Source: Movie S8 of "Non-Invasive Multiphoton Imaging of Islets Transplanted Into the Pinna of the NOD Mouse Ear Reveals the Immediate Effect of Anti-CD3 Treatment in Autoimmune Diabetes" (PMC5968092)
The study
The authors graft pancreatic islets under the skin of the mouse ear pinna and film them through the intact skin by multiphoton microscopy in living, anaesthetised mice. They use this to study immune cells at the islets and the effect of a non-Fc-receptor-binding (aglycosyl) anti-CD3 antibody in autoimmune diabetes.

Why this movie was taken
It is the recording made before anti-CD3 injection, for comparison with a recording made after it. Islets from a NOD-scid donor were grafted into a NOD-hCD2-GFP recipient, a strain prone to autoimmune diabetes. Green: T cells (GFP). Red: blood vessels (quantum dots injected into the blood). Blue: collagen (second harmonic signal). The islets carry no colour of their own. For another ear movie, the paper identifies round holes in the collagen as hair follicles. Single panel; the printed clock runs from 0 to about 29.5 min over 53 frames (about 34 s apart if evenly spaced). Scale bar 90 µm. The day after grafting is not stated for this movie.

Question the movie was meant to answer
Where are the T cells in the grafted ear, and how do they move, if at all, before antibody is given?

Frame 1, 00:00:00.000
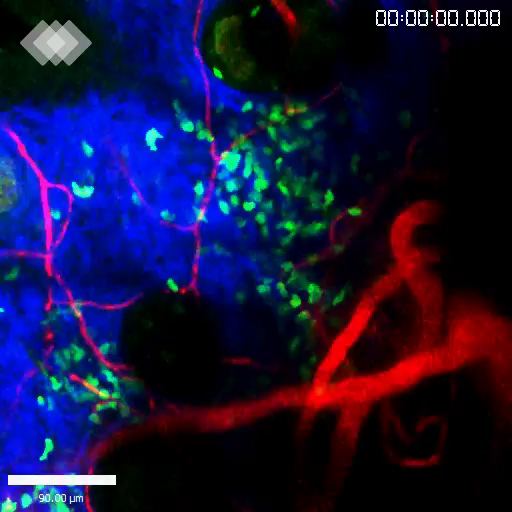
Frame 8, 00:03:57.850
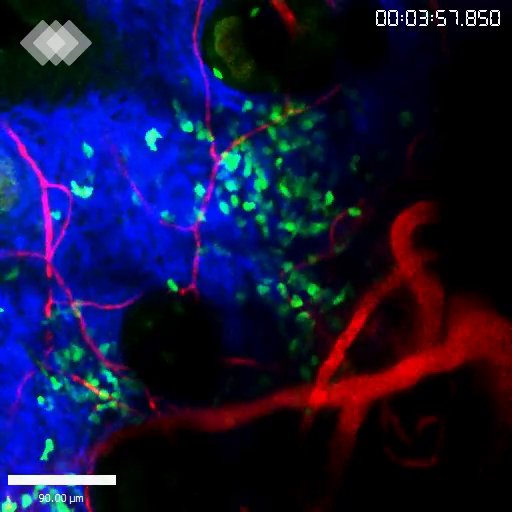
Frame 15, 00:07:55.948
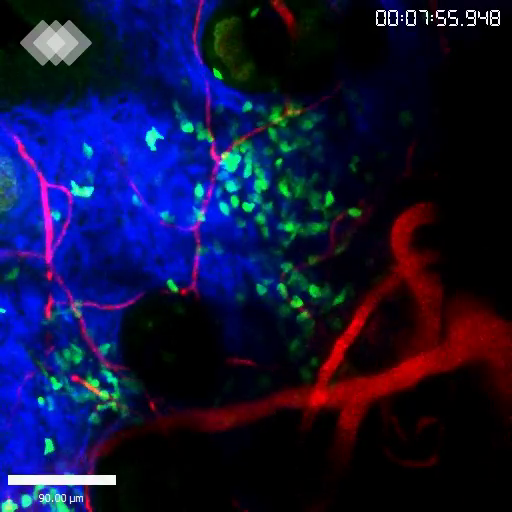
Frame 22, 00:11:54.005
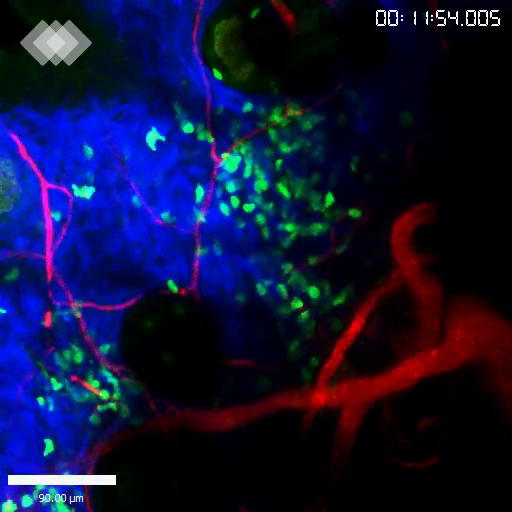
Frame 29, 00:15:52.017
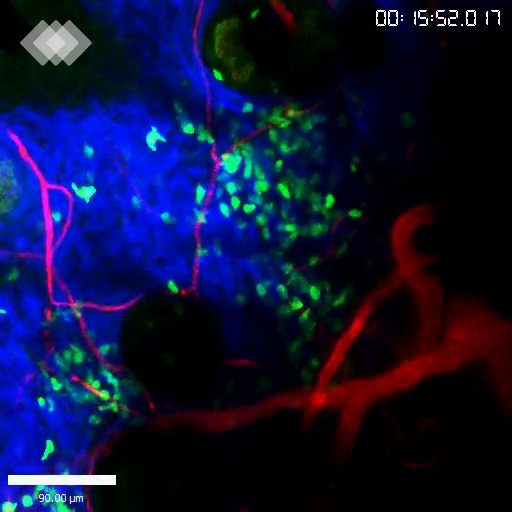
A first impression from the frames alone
The clearest cell reshaping comes from large lobed cells that may not be T cells. Frames: the most obvious protrusion and retraction without travel occurs in the lobed cell beside the capillary loop and the tapered cell below the smaller cluster. The third large cell keeps a notched, claw-like outline. Most small crowd cells keep simple outlines. The notes measured the large cells at 100 to 160 µm² against about 50 µm², with some signal in the vessel channel. Knowledge: dermal macrophages and dendritic cells can stay anchored while moving their processes, and phagocytes can hold GFP from engulfed cells. Inference: the notes' idea that arrested T cells keep probing by actin may rest partly on another cell type, so the small T cells could be quieter than described. Resident memory T cells in skin can also be branched, so identity is open.

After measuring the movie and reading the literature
Anchored, reshaping green cells may not be T cells
In a film meant to show T cells around grafted islets, two large green cells that push out and pull in arms while hardly moving also glow in the red blood-vessel channel more than other equally bright green cells away from vessels, so they may be scavenger cells rather than T cells, but no stain tests this.

The first reader proposed that the clearest reshaping in this 'before antibody' movie comes from three large lobed green cells that may not be T cells. What would settle identity (staining, a GFP-negative recipient, unclipped channels) cannot be run here, and no independent repeat was found: S2 and S4 show no clear equivalent.

The reshaping is real in 3 of 3 cells. A, by the capillary loop, retracts one arm and grows another; C, below the small cluster, retracts and regrows its tail; B, said to hold a claw outline, extends and branches its arms. They shift 3.4-4.0 µm net, and their outlines change by 0.7-1.2 µm over 11 min. Twenty-five small bright cells had a median of 0.40 µm, about twice their frame-to-frame value, and 1 of 25 reached B. Small cells are quieter but not silent. Six other large objects reshape as much as B, some because neighbours overlap, and size correlates with reshaping, so the behaviour is not exclusive.

The stronger evidence is colour. Of 21 cells with equally bright green cores, A and B have median core red 68 and 53; the 13 others away from vessels have 3-16. A small cell at (40,400) is intermediate at 38. C reaches only 27, mostly at its rim, and is at most 98 µm², so the claim narrows to two cells. One small cell beside a bright vessel is redder still (91), probably by overlap, and A also has vessel nearby, which leaves B as the cleanest case.

S9, the same field after anti-CD3, gives mixed support for anchoring. The red cores of four cells stay within about 2 px for as long as they can be followed. By green outline, two of the four stay within 2 µm net, B shifts 5.6 µm or is swapped with a neighbour, and A is lost; 4 of 25 ordinary cells also stay within 3 µm throughout. Footprint persistence did not separate the groups. Anchoring is therefore suggestive, not distinctive.

Sessile phagocytes fit best, at about 0.45: ear perivascular macrophages stay put and take up blood-borne tracer (PMC4961461), and islet macrophages probe while anchored. But dermal macrophage autofluorescence is dim, so saturated green would need engulfed GFP. Resident T cells with true GFP, or bleed-through hidden by clipping, remain possible, although red falls in S9 while displayed green stays saturated.

The paper calls all green cells T cells, selected by brightness and volume, and prints this field in Fig S1 without comment. Two cells would not overturn its speed result. The useful caution is that 'arrested T cells keep probing' should not rest on A and B.

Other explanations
1. Sessile skin T cells with true GFP (resident memory, dermal gamma-delta or epidermal dendritic T cells), about 0.3. For: saturated green; dendritic epidermal T cells stay put, and anti-TCR labelling caused no rounding (PMC6023976). Against: that paper saw no dendrite mobilisation, here arms move in minutes; red is not expected. Depth unknown. Not excluded.
2. GFP bleed-through from very bright T cells hidden by display clipping, about 0.2. For: green is clipped, so true brightness is unknown. Against: red of B falls 63 to 39 in S8 and 142 to 43 in S9 (peak 154), and of the (40,400) cell 163 to 36 in S9, while displayed green stays near 248. Clipping or focus could still produce this; not excluded.
3. Nearby or overlying vessel, or imperfect projection: plausible for part of A (ring red 69) and likely for the cells at (104,394) and (95,384); unlikely for B (ring 14). About 0.05 for both A and B.
4. Same T cells, better seen: A-C are isolated and bright, crowd cells small and blurred. Explains part of the reshaping contrast (size correlation), not the red.
5. Drift, focus or compression: rejected for the reshaping (sustained, directional, drift corrected); likely for much of C's red rim.

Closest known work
Nearest: PMC4961461 (opened): mouse ear dermal perivascular macrophages, mostly sessile, capture blood-borne dextran by protrusions. Same tissue, anchoring and tracer uptake; they had marker identity and no islet graft or T cell reporter. What is left as new: two red-cored, GFP-bright, reshaping cells among reporter 'T cells' in an ear islet graft, identity unproven.
PMC5938291 (opened): islet macrophages anchored at vessels, continuously extending processes, capturing blood particles; isolated pancreatic islets, CX3CR1-GFP.
PMC2583051 (opened): dermal dendritic cells crawl at rest, arrest after LPS and move dendrites; dermal macrophages only dimly autofluorescent.
PMC6023976 (opened): dendritic epidermal T cells, the T cell rival.
PMC10624656 (abstract opening in search only): lysosomal autofluorescence confounds engulfment imaging in microglia.
The searches did not show a report of this in hCD2-GFP ear islet grafts; they cover open PMC titles and abstracts only.

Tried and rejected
Whole-segment red/green ratio and upper-percentile red: contaminated by vessels and colour-compression rims, replaced by plateau-core red. Footprint persistence in S9: negative, did not separate groups. S9 outline tracking: A lost, B moved 5.6 µm or was swapped. Linked S8 tracks lost A, so fixed-threshold masks were used; several crowd masks merge at that threshold. S2 and S4 as independent repeats: no clear equivalent. hCD2-GFP myeloid expression search: nothing usable.

